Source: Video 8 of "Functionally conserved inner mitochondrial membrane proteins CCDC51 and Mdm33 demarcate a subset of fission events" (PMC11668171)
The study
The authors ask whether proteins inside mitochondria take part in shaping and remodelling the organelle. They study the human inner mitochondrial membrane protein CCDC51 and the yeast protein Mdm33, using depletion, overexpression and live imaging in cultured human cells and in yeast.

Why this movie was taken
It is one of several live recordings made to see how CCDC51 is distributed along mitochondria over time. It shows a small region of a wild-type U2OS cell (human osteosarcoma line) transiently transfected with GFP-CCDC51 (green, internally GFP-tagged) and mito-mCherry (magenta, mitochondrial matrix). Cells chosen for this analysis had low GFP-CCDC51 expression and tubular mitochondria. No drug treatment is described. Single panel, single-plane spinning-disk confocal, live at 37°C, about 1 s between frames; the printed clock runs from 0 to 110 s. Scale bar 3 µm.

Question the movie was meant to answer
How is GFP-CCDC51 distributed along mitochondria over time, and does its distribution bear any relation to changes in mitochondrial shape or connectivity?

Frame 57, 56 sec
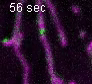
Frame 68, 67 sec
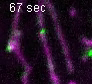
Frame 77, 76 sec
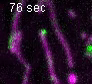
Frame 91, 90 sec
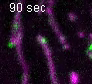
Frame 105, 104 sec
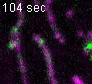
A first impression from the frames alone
One daughter visibly keeps the whole CCDC51 focus, and the cut appears to fall beside it. Seen: by 64-67 s the matrix minimum lies about 0.2 µm above the focus. At 68 s the gap opens on that side, CCDC51 stays on the lower tip, and the recoiling end has no comparable focus. The focus remains distinct until about 109 s. Inference: the assembly may mark one edge of the constriction rather than form a ring that is cut in two, so daughters could inherit unequal inner-membrane composition. The offset is near the resolution limit and this is one event.

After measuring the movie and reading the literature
One daughter mitochondrion keeps nearly all the CCDC51 spot
In two of five human movies examined, a spot of the inner-membrane protein CCDC51 stayed bright on one daughter when the mitochondrion split; in one of those two it had shifted about 0.2 µm off the narrowing some five seconds earlier.

First, what could not be tested. There is no bead registration, no scission point finer than a gap of about 0.5 µm, and no labelled Drp1 in this movie. The upper-tip test was not calibrated with a simulated partial spot. The slip described below was not repeated in the one other persisting event measured.

A spot of the inner-membrane protein CCDC51 appears on a long mitochondrion, wanders, and settles where the tube narrows. The tube breaks between frames 68 and 69, and the spot stays on the lower daughter. Its signal above the tube is 3036±200 in frames 59-63, 4045±172 in 64-68 and 3247±196 in 69-76. It is not halved. The last step is a fall of about 20%, mostly from a higher shaft reference (raw fall 6%), so a small loss is possible. The upper end shows no spot while visible, although its green-to-matrix ratio is raised in the first two frames (0.53 and 0.45 against 0.32 and 0.26). One-sided retention of most of the spot is therefore seen.

The spot is not a steady edge marker here. The narrowest point lay about 0.1 µm below it in frames 47-58, coincided in 59-63, and lay 0.22 µm above it in 64-68, after the spot jumped about 0.17 µm in one frame. A whole-channel jump is unlikely because the right blob did not move and the left one kept its y offset in that step, but the references scatter by about 2 px, close to the 2.6 px jump.

Retention is clear in 2 of 5 human movies, this one and Video 7. Video 10 is ambiguous: CCDC51 and Drp1 appear on opposite ends, but a separate green patch may explain it. In Videos 6 and 9 the spot fades, with a weak one-sided remnant in Video 6. In Video 7 the offset is within about 0.1 µm in most of the last frames and changes sign, so the slip stands at 1 of 2.

The source paper plots this event in Fig. 5B, bottom row, with one of two arrowed ends green. It counts 18 of 28 foci dissipating, hence ten that do not, without sidedness in the passages read. The nearest other paper opened scores SLC25A46 on one or both daughter tips and usually finds two.

What is left as new is the sign-changing offset and late slip in one event with a transfected fusion. Why it slips, whether slipping decides inheritance, and whether the daughters differ in membrane composition are untested. The useful next step is signed offsets and daughter shares in the persisting events, in raw registered data with Drp1.

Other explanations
1) Fixed marker of one edge (about 15%). For: steady -0.2 µm for five frames, gap on that side. Against: sign change and coincidence before; no steady offset in Video 7 (+0.13 to +0.20 in frames 41-46, -0.03 to -0.13 in 47-50, +0.07 to +0.13 in 52-54; frame 51 an outlier at +0.63). For it, weakly: the 52-54 sign also puts the minimum toward the daughter that loses the focus.
2) Focus still on the constriction, displaced by pinching or matrix refilling (about 15%). For: lower matrix brightens under the focus from frame 64. Against: the lower tube moved only 0.04 px.
3) Registration, sequential exposure or compression makes the 63-64 jump (about 10%). For: reference scatter of about 2 px and red speckle. Against: right blob and left y did not step. Retention does not depend on this.
4) Upper focus out of plane or hidden (about 3%, affects retention only). Against: upper matrix in focus and clear of text in frames 69-72.
5) Transfected-protein aggregate (about 25%, compatible with 1-2 and the main reading). For: transient transfection, wandering spot. Against: low expression; foci at 36% of fissions v 6% by chance. Untested here.

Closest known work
Nearest opened: PMC10052876: outer-membrane SLC25A46-GFP at fissions scored as both tips, one tip or neither positive; 'at least one and usually two' foci. Same kind of scoring, one-sided cases included; different protein and membrane.
PMC11668171 (source, opened): the same event plotted, one end green; sidedness not counted.
PMC11423663 (opened, passages): Atg44 completes Dnm1 fission; no daughter-sidedness in the passages.
Abstracts only: PMC13364638 (DRP1 diffuses and stalls at preconstricted sites), PMC5472732 (inner-compartment constriction), PMC4680886 (Mdm33 genetics and lipids).
Left as new: the sign-changing offset and late slip of CCDC51 in one event.

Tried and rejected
Rejected: equal splitting; a constant 0.2 µm offset (sign changes); an upper focus merely hidden or out of plane. Weakened on review: 'whole' (20% fall in excess, upper-tip ratio raised in two frames); exclusion of a channel jump (references scatter by about 2 px); Video 10 as a repeat and as CCDC51 parting from Drp1, because the tracked green from frame 11 may be a different patch. Not used: offsets before about frame 40 (shallow constriction, unreliable axis) and Video 10 separations.

